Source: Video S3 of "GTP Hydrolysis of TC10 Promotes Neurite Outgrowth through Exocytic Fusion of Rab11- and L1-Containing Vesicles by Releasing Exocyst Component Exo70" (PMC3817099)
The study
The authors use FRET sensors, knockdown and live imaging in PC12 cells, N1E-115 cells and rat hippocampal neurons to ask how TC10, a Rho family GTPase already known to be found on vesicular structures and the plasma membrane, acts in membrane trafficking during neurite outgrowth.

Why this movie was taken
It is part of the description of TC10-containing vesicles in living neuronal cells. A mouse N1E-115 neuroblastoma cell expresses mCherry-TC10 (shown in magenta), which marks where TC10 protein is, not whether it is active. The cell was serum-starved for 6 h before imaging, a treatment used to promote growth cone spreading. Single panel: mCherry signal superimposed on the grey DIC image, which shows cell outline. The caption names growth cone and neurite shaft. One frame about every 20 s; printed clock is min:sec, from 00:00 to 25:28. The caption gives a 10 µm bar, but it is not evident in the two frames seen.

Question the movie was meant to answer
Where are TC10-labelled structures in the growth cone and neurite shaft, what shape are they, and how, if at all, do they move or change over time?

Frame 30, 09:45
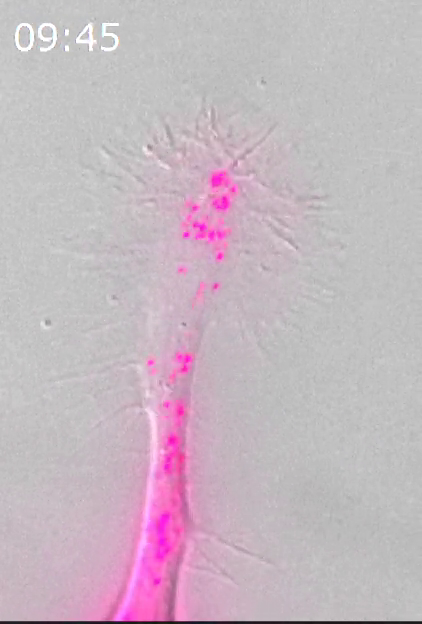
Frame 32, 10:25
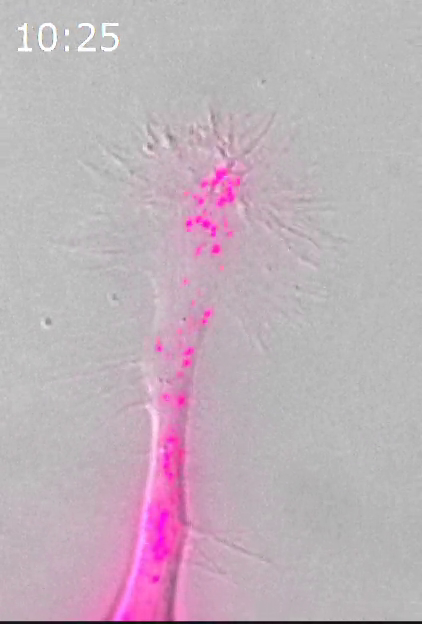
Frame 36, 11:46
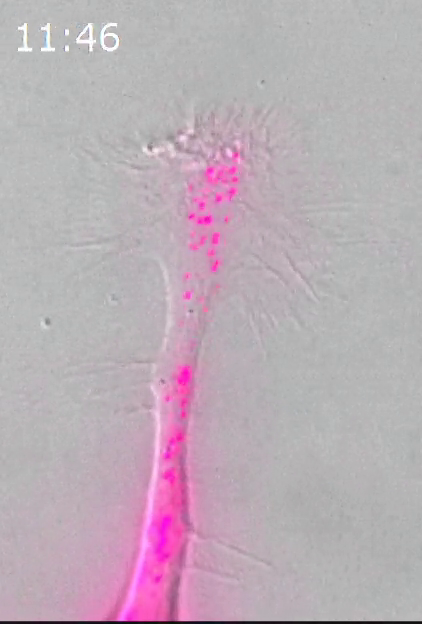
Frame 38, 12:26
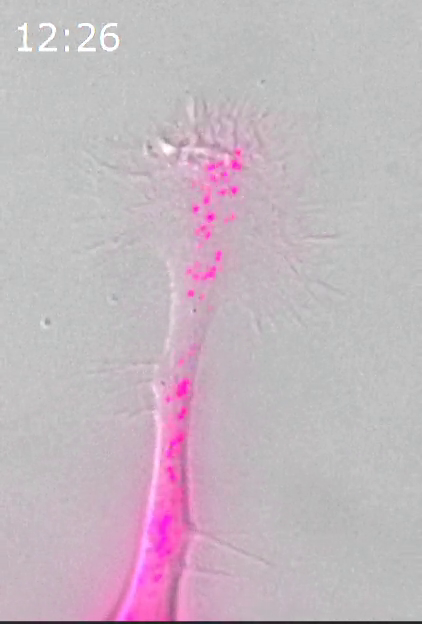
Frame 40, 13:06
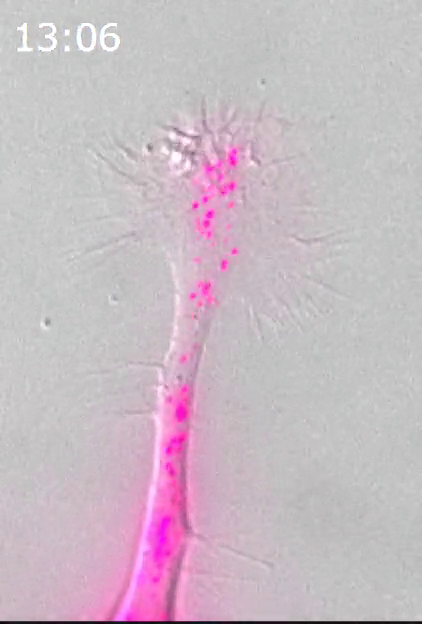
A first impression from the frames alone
The main ruffle starts where the cone meets a fixed particle, then folds inward before the cone turns away. Seen: one refractile particle keeps its position throughout. The margin reaches it, and around 10:25-12:26 the brightest DIC ruffle forms beside it, spreads as a transverse ridge, gathers into a knob by 13:06 and is drawn toward the axis by 14:26. The cone later advances toward the other flank. The notes describe the ruffle but not this coincidence. Known: contact and adhesion can trigger local ruffling, and growth cones can turn at obstacles or local cues. Inference: contact or local anchoring may have started the ruffle and biased steering. With one particle and one cell, coincidence is quite possible. A smaller particle lies in the path of the later fan, where no comparable ridge is evident.

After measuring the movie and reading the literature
Growth cone fold beside speck, cause unproven
In one filmed nerve-cell growth cone, the first of five bright membrane folds appeared right beside a speck stuck to the glass, but three of the five began well away from the clear specks and the cone had lain beside that speck for minutes, so this movie cannot show that the speck caused the fold or the later turn.

What this movie cannot do comes first. It shows one cone and a few specks, without particle-free cones or actin imaging, and the two other movies opened have no DIC. Cause is therefore untested.

A growth cone is a thin sheet whose edge extends, lifts and folds back. The first reader saw the brightest early fold appear where the cone met a speck fixed to the glass. That coincidence is real. The speck stays put, and at frames 34-35 a bright fold touches it, then separates and travels inward.

The speck is not needed for folding. Of five bright fold events, one began beside this speck and two within 21 px of any clear speck; three began 34-62 px away. Several were about as strong (34-40). Weak relief rose along the whole front at frames 31-33, and the margin had lain beside the speck for some 4-6 minutes without a bright fold. Neither of two specks in or beside the withdrawing left flank raised a bright ridge, though a retracting flank is a weak control.

Some results favour the reader. Both specks met by the advancing front had a fold within 21 px, and relief was greatest near the first speck at frames 32, 34 and 35. This also corrects the reader, who thought the smaller speck had no comparable ridge. There, however, ruffling was already present alongside.

Steering is not supported. The leading vesicles stayed at x=216-220 through frames 31-47 and moved fast to the right only after frame 49. A slight lean began around frames 17-21, before the fold, but roughly when the margin came beside the speck, so an effect of contact on the lean cannot be excluded. At the smaller speck the cone advanced past rather than turning away.

The best reading is ordinary ruffling and folding (about 70%, inference). Passive pinning may have set where the fold began (about 20%); a signal that steered the cone is unlikely (about 8%).

The passages found in the source paper do not discuss this. Figs 5A and S6A show ridge and speck unmarked, and S6A at 7:40 shows a fold elsewhere. Growth cone lamellipodia are known to lift and ruffle on retraction (PMC4713067), and folding inward is described in NG108-15 cells (PMC3705140). Held, ligand-coated beads can trigger local actin assembly (PMC3765355). What remains new is only an unreplicated coincidence with a speck.

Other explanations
(a) Passive pinning: the margin catches on the fixed particle, which sets where a fold begins, then slips off. For: touch at f34-35, separation by f38-39, immobile particle, and a fold near B as well. Against: 3 of 5 folds start 34 px or more from clear particles; no tension seen; the f61 ridge joins earlier ruffling. About 20%.
(b) Contact signalling triggers ruffling and steers the cone. For: proximity at 2 of 2 advancing-front particles; the lean starts after the margin comes beside A; adhesive beads can trigger local actin assembly. Against: minutes of delay, 3 of 5 folds elsewhere, no fast turn until after f49. Also, a fold near B was followed by continued advance past B, not by turning away. About 8%.
(c) Imaging artefact. Against: stable particles, distinct frames, continuous movement of the fold. About 2%; DIC shading may exaggerate left-sided brightness.

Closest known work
Nearest: PMC4713067 (opened, passages): DRG growth cone lamellipodia, 'during retraction, they also lift up and ruffle'. Same: growth cone ruffling, no particle needed. Differs: cell type, ~87 s cycles. Left as new: only the unreplicated coincidence with a particle.
PMC3705140 (opened, passages): 'fold collapse' in NG108-15 cones. Same: inward folding while the centre persists. Differs: whole-cone collapse, cytoskeletal labels.
PMC3765355 (opened, passages): trapped apCAM-coated beads on Aplysia cones can trigger local actin assembly. Same: local response to a held particle. Differs: known ligand and restraint.
PMC3765352 (opened, passages): hippocampal filopodia climb 100-600 nm steps within minutes. Differs: patterned steps, no ruffle scoring.
PMC2132711: attempted, not openly available.

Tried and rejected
Unmasked bright-relief tracking (dominated by vesicle halos and particles); fixed-bin relief SD (no sharp onset order); contour-based chance estimate (follows filopodia); particle B tracking after about f57 (cone covers B). The first haze centroid used a clipped signal of changing brightness; repeated with brightness-scaled thresholds it gave a similar, gradual drift. Not possible: particle-free cones, other cells, actin or adhesion. Source figures were viewed alongside the pixel work, so the check was not blind to them. The earlier statement that the lean preceded contact effects was too strong and is withdrawn.

